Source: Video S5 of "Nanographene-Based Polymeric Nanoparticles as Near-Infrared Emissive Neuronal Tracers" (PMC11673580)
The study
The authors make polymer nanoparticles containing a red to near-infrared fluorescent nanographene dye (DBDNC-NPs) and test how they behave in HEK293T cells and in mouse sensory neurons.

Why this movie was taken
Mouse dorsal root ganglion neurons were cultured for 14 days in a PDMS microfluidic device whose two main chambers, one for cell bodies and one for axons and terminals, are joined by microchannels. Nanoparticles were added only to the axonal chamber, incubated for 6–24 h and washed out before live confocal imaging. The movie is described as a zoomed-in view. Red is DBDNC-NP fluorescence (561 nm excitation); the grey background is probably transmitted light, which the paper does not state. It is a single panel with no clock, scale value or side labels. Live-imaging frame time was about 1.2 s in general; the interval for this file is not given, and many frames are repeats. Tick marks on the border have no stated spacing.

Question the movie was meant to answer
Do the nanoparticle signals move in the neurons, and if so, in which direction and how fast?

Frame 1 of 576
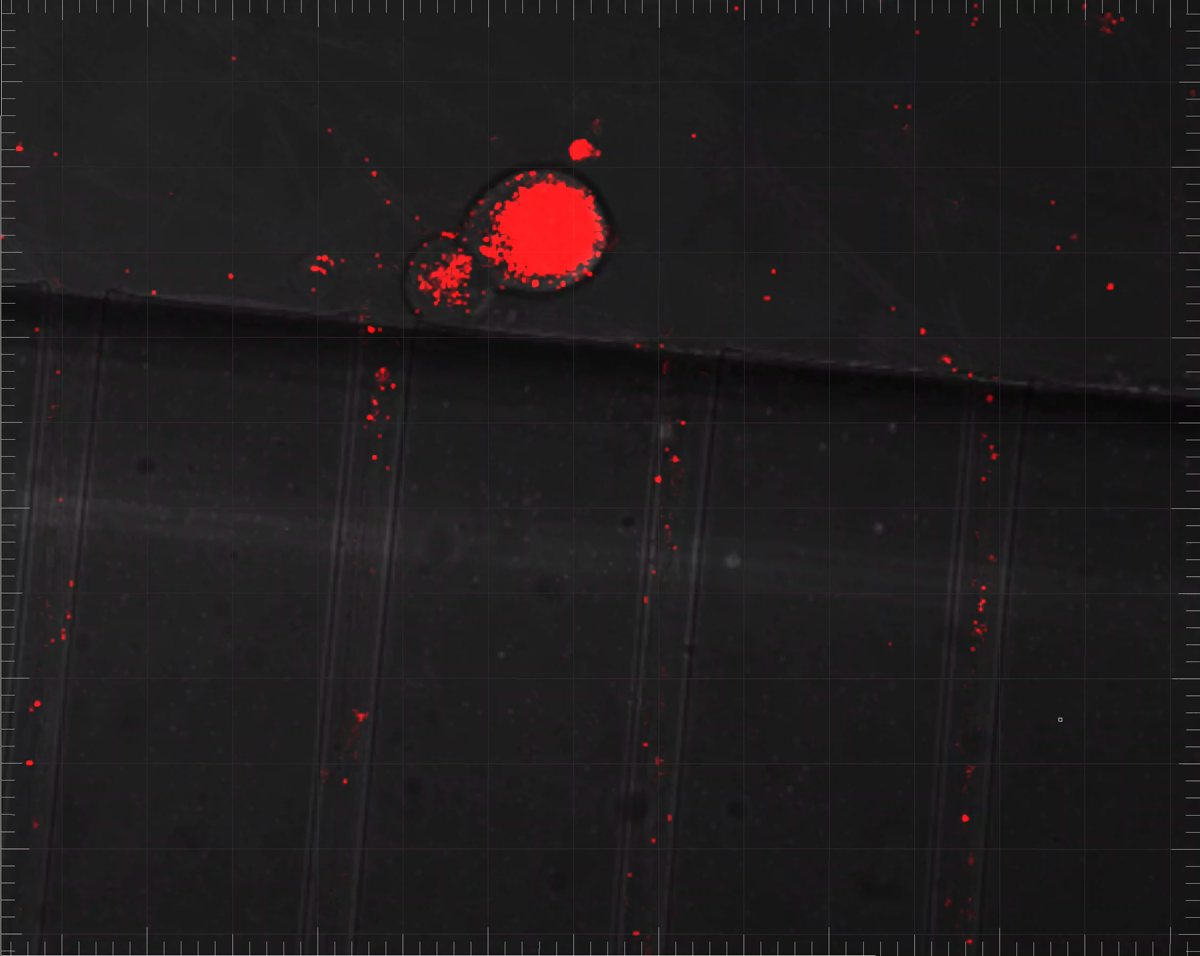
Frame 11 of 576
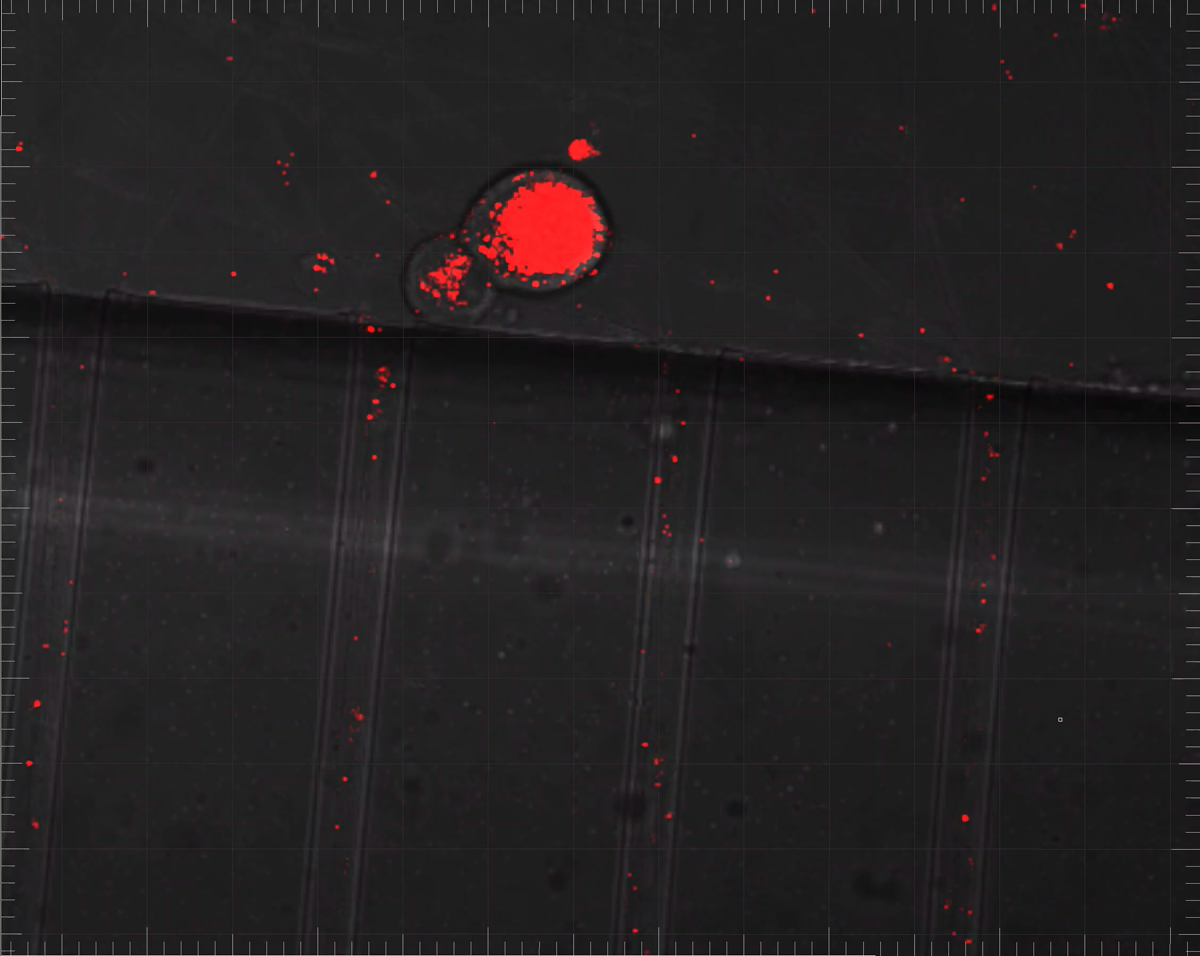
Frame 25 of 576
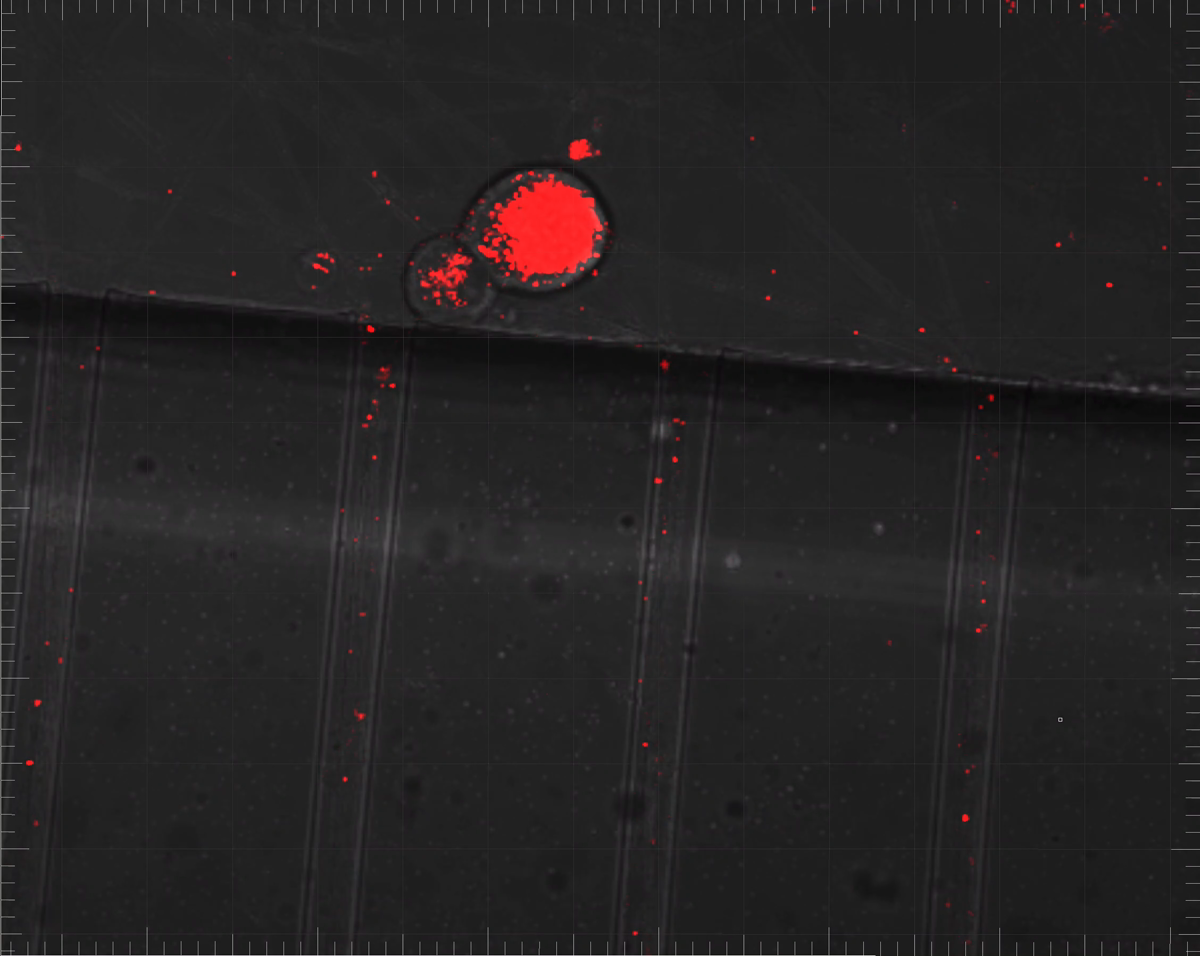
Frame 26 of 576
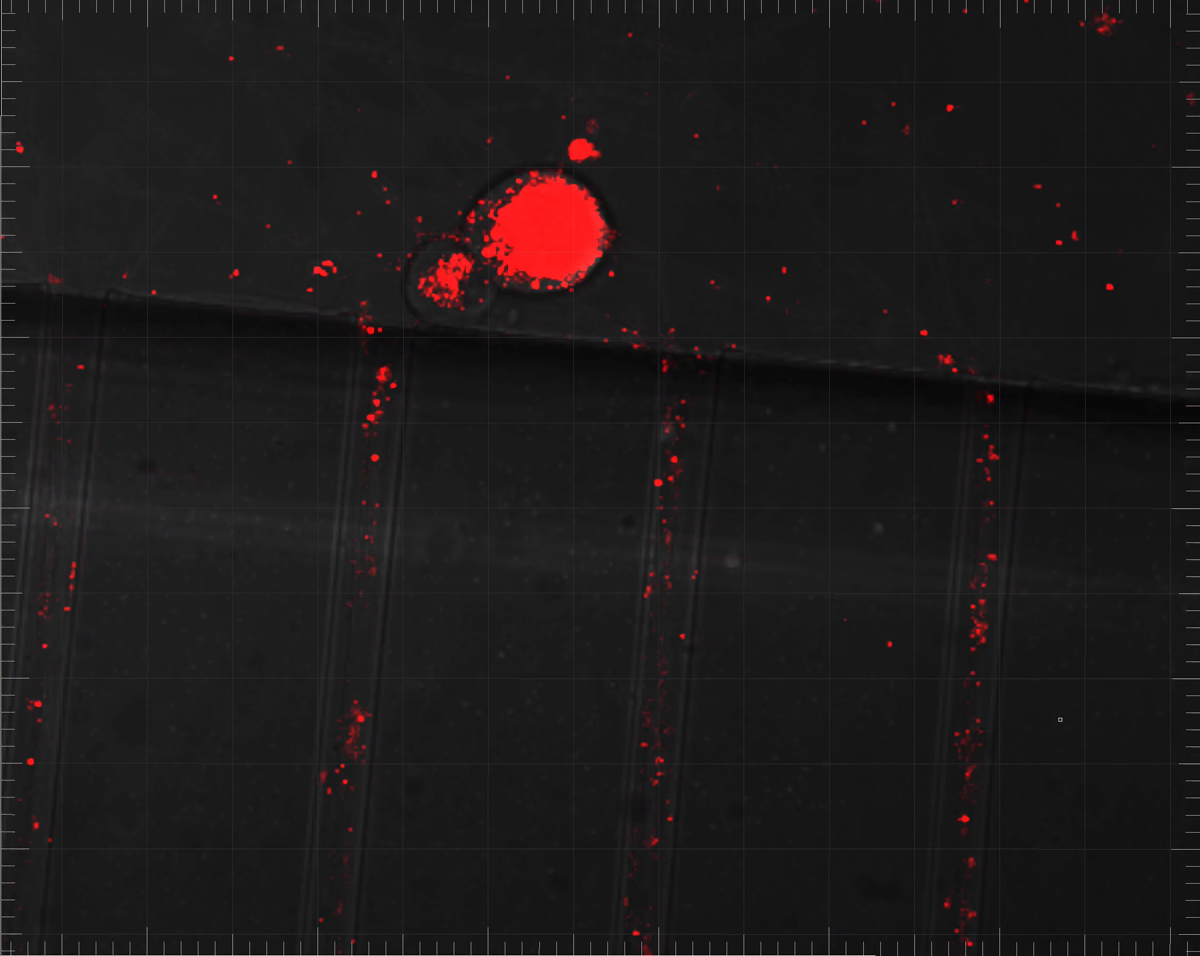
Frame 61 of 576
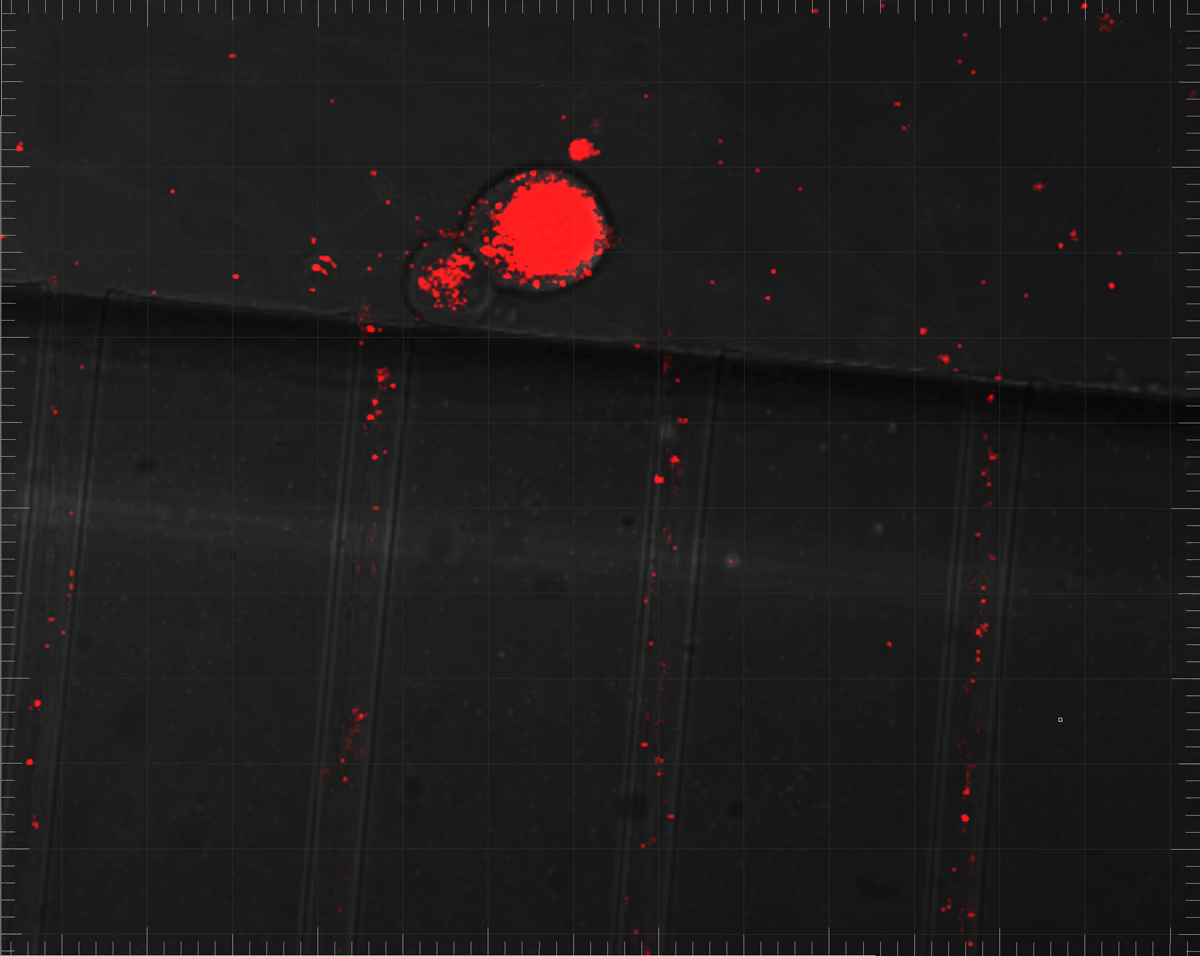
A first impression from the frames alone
One of the brightest compartments runs about a soma width and then reverses repeatedly on one line. Seen: most bright compartments in this movie are parked, but this one covers a long path, switches direction several times and is drawn out along its path. Known: in other neurons, late endosomes and lysosomes can carry dynein and kinesin together and switch direction. Inference: a large load does not by itself stop transport, so parking of other bright compartments needs another cause, such as tethering. Alternatives are a surface-stuck particle swinging on the process, or two compartments alternately detected. Later cycles replay the same event, so n is 1.

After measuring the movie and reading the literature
One bright nanoparticle spot shuttles, then parks
In one recording of cultured sensory neurons, one bright nanoparticle spot moved back and forth along a thin straight cell process and ended 27 micrometres away, where a spot then stayed put, but the images are too far apart to tell motor-driven transport from sliding by diffusion.

The test that would separate motor transport from sliding came out undecided, so the observation is firm and its cause is not.

Nanoparticles taken up by sensory axons are expected to travel in endolysosomes towards the cell body. In this movie 1 bright object shuttles on a thin process, while 10 bright sites in the scanned part of the cell-body chamber stay lit. The file replays 30 distinct time points about eight times, so this is one event.

During the first twelve time points one bright spot goes back three times along a straight process visible in transmitted light: 51 µm of path, 27 µm net, with 0.19 µm of sideways scatter. Eleven of 13 bright, non-persistent blobs belong to it. The first reader missed the ending: for the remaining time points a spot sits on the same line at a site that was dark before. It is close to the image edge and dims more than six of seven static sites, so the identity of the parked spot is likely, not certain.

Fig 5c spots place its 0, 60 and 180 s panels at time points 4, 5 and 9: consecutive images are tens of seconds apart. With 11 steps, the net drift (P = 0.12), the reversals (P = 0.38) and the MSD exponent (1.19, inside the range for pure diffusion) do not show directed runs. The later arrest is a real change of behaviour, but capture of a diffusing particle would also give one. I put motor-driven transport at 0.5, diffusion along the process at 0.3, and several compartments at 0.12. Elongation along the path, clear in 7 of 11 images, is probably movement during a scan or stack.

The claim that a large load does not stop transport is not supported: brightness is not size, and this track ends parked. Inside or outside the process, its owner and the direction to the soma are unknown.

The paper reports mostly retrograde movement and no reversals; its Fig 5c crop leaves this path out, and Figs 6, S13 and S14 show no such track. The nearest result opened, quantum-dot BDNF in DRG axons, already has back-and-forth over 3-7 µm and rare reversals. What remains new is one longer example elsewhere in the culture. The independent movie S3 does not repeat it.

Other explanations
1. One-dimensional diffusion of a particle or vesicle along the process, inside or attached outside, then capture: about 0.3. For: none of the three step tests rejects diffusion; D is about 0.33 µm²/s at 36 s, similar to a micron-sized particle in water (calculated). Against: a freely diffusing loaded vesicle in crowded cytoplasm should be slower (general knowledge), so it would have to be outside and guided with 0.19 µm scatter.
2. Two or more compartments seen alternately, or a different one parked at the end: about 0.12. For: coarse sampling, and the parked spot dims more than most static sites (0.40 against 0.58-0.99 in six of seven). Against: one bright blob each time, the parking site is dark until the path empties, and the first parked levels (64, 54, 76, 50) fall in the moving spot's range.
3. Noise, splice or loop artefact: below 0.03. Flicker specks are mostly dimmer and scattered.
4. Swinging tether or moving process: below 0.03. The range is 27 µm on a straight, static line.
The process belonging to a non-neuronal cell cannot be tested. Elongation is probably movement during a scan or between z-slices; stretching by opposed motors is not testable.

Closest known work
Nearest: PMC9008462 (opened in passages), quantum-dot BDNF in rat DRG neurons in compartmented devices. Same: sensory axons, cargo loaded at axons, linear back-and-forth motion, pauses, stationary phases. Differs: back-and-forth was confined to 3-7 µm and mostly in the axonal compartment, and reversal of long-range transport was seen in two cases. What is left as new: one object with backward excursions of 2-6 µm within a 27 µm drift, in the cell-body chamber, with a polymer nanoparticle.
PMC10662051 (opened in passages): purified dynein and kinesin-3 on vesicles reverse without regulators, with elongation before reversals. In vitro; our elongation is not time-resolved.
Abstract only: PMC9452499 (lysosomes and ARL8), PMC10035078 (late endosomes in dendrites), PMC9118757 (nanodiamonds in cortical neurons), PMC6385319 (Rab5 endosomes in hippocampal axons).

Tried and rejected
Extra time points in other loops: none beyond the 30 states, plus two blended or duplicate ones. Kymograph 30 px off the line: only the stationary cluster, no runner. Other bright movers in the scanned chamber: two isolated single-frame blobs. Event in S3: none, although the S3 loop splitting was imperfect. Step tests for directed motion: not significant. A 1.2 s interval for this file: rejected, since a 9.5 µm step would need about 8 µm/s and Fig 5c gives tens of seconds. Direction to soma: not assignable. Not possible here: faster imaging, membrane or LAMP1 label in the same track, motor inhibition.

